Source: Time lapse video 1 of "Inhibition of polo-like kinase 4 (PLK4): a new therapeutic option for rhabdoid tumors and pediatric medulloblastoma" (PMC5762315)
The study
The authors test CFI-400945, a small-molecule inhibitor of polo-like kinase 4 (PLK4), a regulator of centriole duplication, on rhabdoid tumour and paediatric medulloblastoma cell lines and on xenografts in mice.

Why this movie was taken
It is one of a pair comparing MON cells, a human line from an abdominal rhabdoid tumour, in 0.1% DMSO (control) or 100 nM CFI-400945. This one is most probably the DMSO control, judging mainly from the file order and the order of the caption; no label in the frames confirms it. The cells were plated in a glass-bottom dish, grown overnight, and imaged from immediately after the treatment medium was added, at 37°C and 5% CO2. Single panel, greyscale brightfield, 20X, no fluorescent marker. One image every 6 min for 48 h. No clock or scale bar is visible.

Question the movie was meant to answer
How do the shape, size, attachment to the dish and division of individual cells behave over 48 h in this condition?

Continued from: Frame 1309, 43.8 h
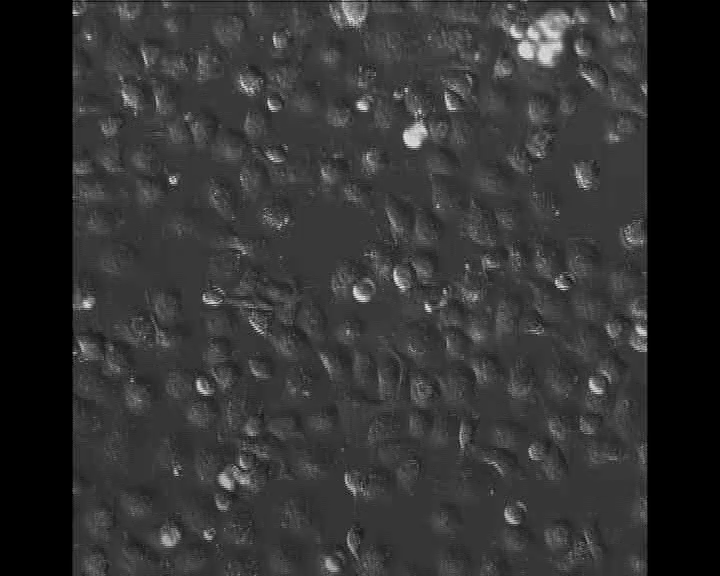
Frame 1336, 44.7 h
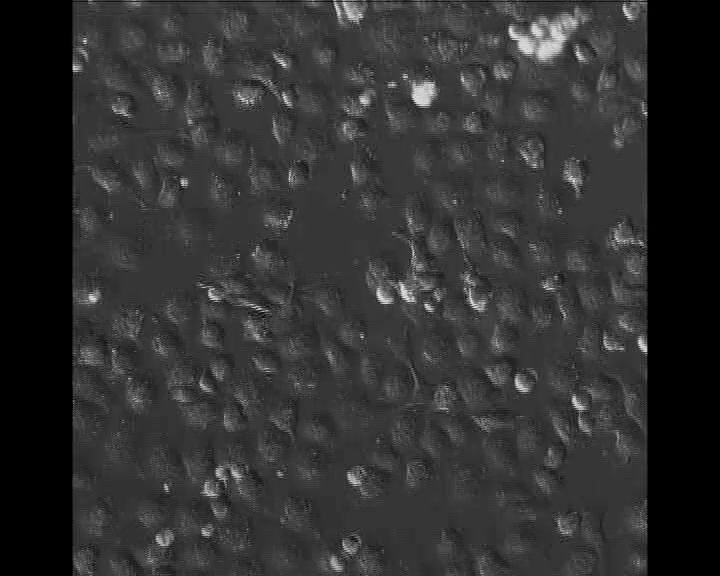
The MON cells finish two divisions at different stages of exit. In the lower right, a cell still round at 43.9 h is a tight pair by 44.1 h and has largely flattened by 44.5 h, so cleavage and readhesion together take little more than half an hour. A left-centre cell, already round at 43.8 h, becomes a pair by 44.4–44.5 h and is only starting to flatten.

The mid-field sphere from 43.0 h has still not clearly split after more than 1.5 h, suggesting delayed spindle assembly or checkpoint release, if it is mitotic. Its compacting neighbour was probably not entering mitosis: it becomes irregular, and a branched process links it to a cell above by 44.7 h. Protrusion or a stretched tail could produce this. Another cell, in the lower right-centre, rounds by 44.5 h.

The collapsed cell moves about two widths toward the small bright bodies by 44.3 h, then stops. A thin link to a faint cell above beforehand supports towing. It remains unsplit after nearly 11 h.

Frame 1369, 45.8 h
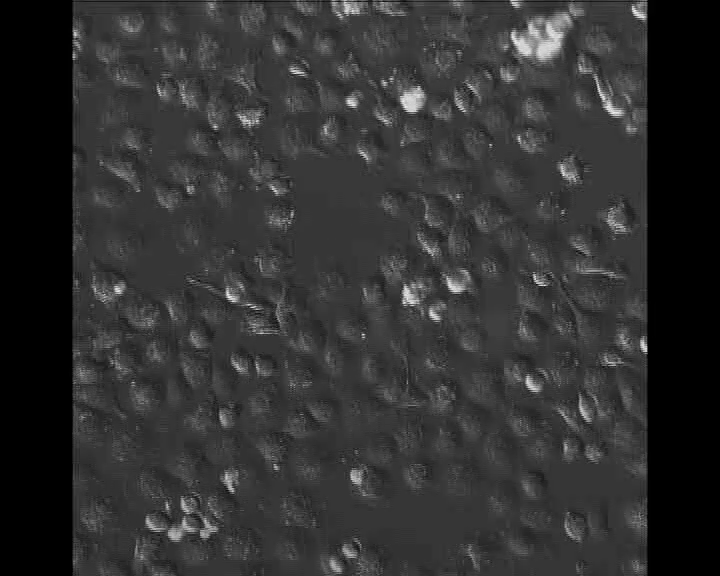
The MON cells near mid-field reorganise by retracting, rounding and migrating apart. A cell with a long upward process withdraws it by 44.9 h and is a bright round body by 45.1 h. It remains single through 45.8 h, consistent with mitotic entry but too early to judge. The nearby branched link does not persist: a cell body moves up and away from the bright group behind a thin process, so active protrusion now looks likelier than a stretched tail. The mid-field sphere, round since 43.0 h, becomes two-lobed at about 45.0 h, two hours after rounding, but only one compact body is seen from 45.3 h and it flattens by 45.8 h. Slow cleavage with one daughter hidden by its neighbours, or a failed one, would both fit.

The lower right-centre cell is still single more than an hour after rounding. Below the upper-right cluster, a bright body appears by 45.1 h and from 45.3 h is joined by a thick strand to a cell above; this could be a trailing tail or a cytokinetic bridge. At lower left, about five round bodies gather instead of respreading, so slow readhesion or arrest remains possible. The collapsed cell stays unsplit after about 12 h and shifts only slightly.

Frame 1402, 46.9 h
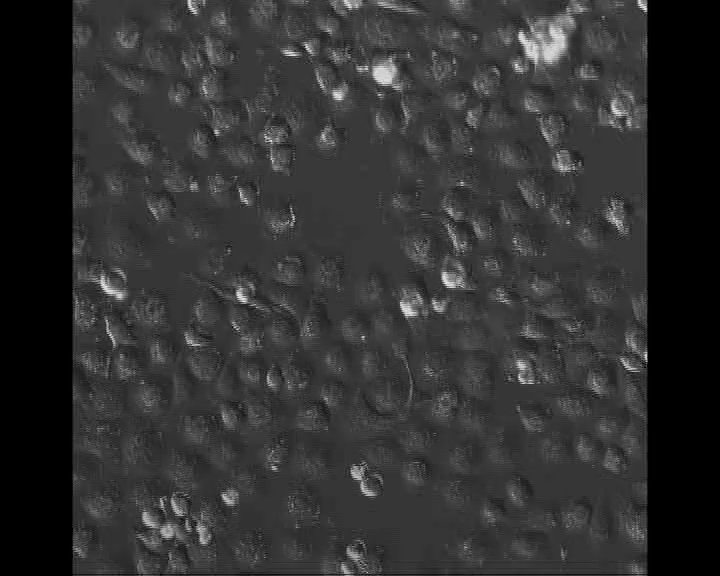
Some MON cells leave the rounded state while others enter it. Two small left-centre bodies, probably daughters, have flattened by 46.3 h, and the bottom-edge pair is dimming by 46.9 h. At the left edge, a cell rounds by 46.2 h and stays single, consistent with mitotic entry. A flat cell in the lower centre also rounds beside an existing bright body; the result resembles a daughter pair, but it did not come from a visible cleavage.

The lower right-centre cell stays round until about 46.2 h, nearly two hours, beside a second cell that has partly rounded. At 46.4 h it breaks into several lobes, and by 46.9 h a compact, two-lobed body remains while the neighbour has flattened. Late cleavage with strong blebbing, or a failed exit, could explain this; their overlap hides which lobes belong to which cell.

The thick upper-right strand is drawn into the lower round body by 46.7 h, favouring a retracting tail over a cytokinetic bridge. The collapsed cell, unsplit after 13 h, moves over a width, with a brief link to a cell below again suggesting adhesion to neighbours. The lower-left group loosens but stays rounded.

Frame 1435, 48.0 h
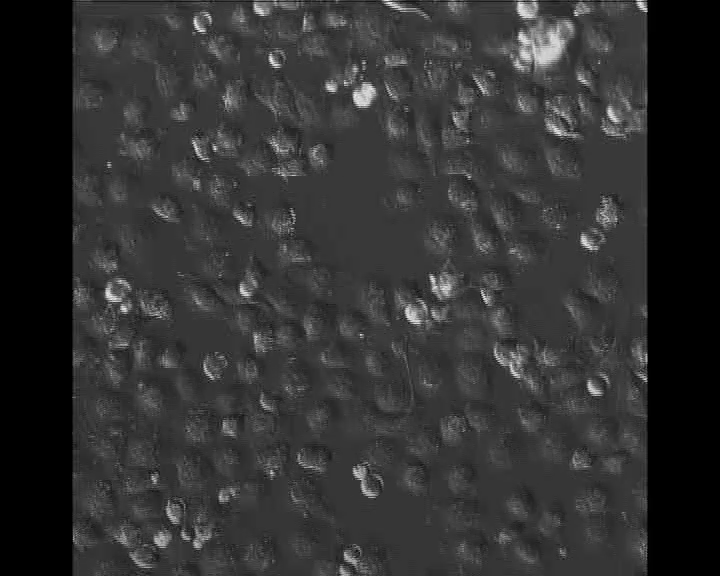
Several MON cells are still entering the rounded state at the end of the recording. One near the right edge and one below it are smooth and round by about 47.3–47.5 h and remain single at 48.0 h. A slender cell near the top also draws in its ends and rounds by 47.5 h. All three fit mitotic entry, with outcomes beyond the movie. The left-edge cell is still undivided nearly two hours after rounding.

Exit is less orderly elsewhere. A smooth round cell in mid-field becomes lobed at 47.1 h, then stays compact and ragged without a clear split, suggesting blebbing, abnormal exit or early death. The round body that drew in the thick strand turns angular and flattens against the cell above, so it was probably a detached migrant rather than mitotic. A long process on the right comes and goes within half an hour.

The collapsed cell, unsplit after 14 h, drifts again. The many completed divisions and denser population fit the vehicle control, without proving it.

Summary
MON cells cycle between two mechanical states. In interphase they grip the glass, spread and crawl; to divide they loosen adhesions, round under cortical tension, cleave on what should be a bipolar spindle, and readhere. At 0.0 h the population is sparse and mostly flat. Unsynchronised divisions are seen from the first hour (a pair at 0.9 h) to about 45 h. Rounding to cleavage usually took half an hour to an hour or slightly more, and the fastest daughters flattened within minutes. Two cells rounded while still tied to the glass by a long process, which parted before cleavage at 8.0 and 14.0 h. Some daughters blebbed strongly or stayed round for hours after cleavage, so a round cell is not necessarily in mitosis. Between divisions, cells extended and withdrew long processes and moved substantially, closing and opening bare areas; a slow common displacement may be partly stage drift. One large textured cell collapsed at 33.5–35.7 h and stayed an unsplit, drifting sphere to the end, probably dead. Other rounded cells gathered into persistent clusters. By 48.0 h the field is much denser, consistent with proliferation plus immigration.

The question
The movie answers the question for shape, attachment and two-way division. Cells are polygonal, fan-shaped or slender when attached and compact when rounded; most remain attached, and many complete two-way division and respread. Clear examples are 4.3–5.6 h, 21.8–22.5 h, 36.4–37.6 h and 43.9–44.5 h. An approximate automated count roughly doubles, from about 80 to 170 objects, between the 0.0 and 48.0 h frames. A minority of large cells persists, but no general enlargement is apparent. In the other movie of the pair the same count rises only from about 65 to 85 and most cells become broad and large, so this one is almost certainly the DMSO control. Absolute size cannot be measured without a scale. Centrioles, spindles and ploidy are invisible, and overlap hides some outcomes.

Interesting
Large textured cells migrated for many hours without visibly dividing. One was most probably the round cell of 0.0 h: it spread undivided within 20 minutes, migrated for over a day, then rounded at about 28 h, blebbed and joined a cluster. Another collapsed at 33.9 h. They could be polyploid or senescent. Non-division is fairly secure while they could be followed; the cause is a guess. FUCCI reporters, DNA content and senescence staining would test it.

The upper-right refractile cluster, assembled by about 32 h, persists to 48.0 h and gains freshly rounded neighbours; a smaller one forms at lower left after 45 h. They could be weakly adherent, spheroid-like colonies or a mix of arrested and dying cells. Persistence is clear, viability unknown. A live/dead dye, a caspase reporter and replating the clusters would separate these.

Sister cells often readhere unequally. After splits at 14.2, 14.6 and 18.0 h one daughter flattened within minutes while the other stayed round for one to seven hours. An unequal share of adhesion or retraction fibres, or damage in one daughter, could explain it. The asymmetry is clear in these cases, the cause a guess. Live integrin and histone labels would help. Groups of three bodies at 14, 28.9 and 40.8 h look instead like a process remnant beside a pair, a blebbing pair, and neighbours, so no tripolar division is established.

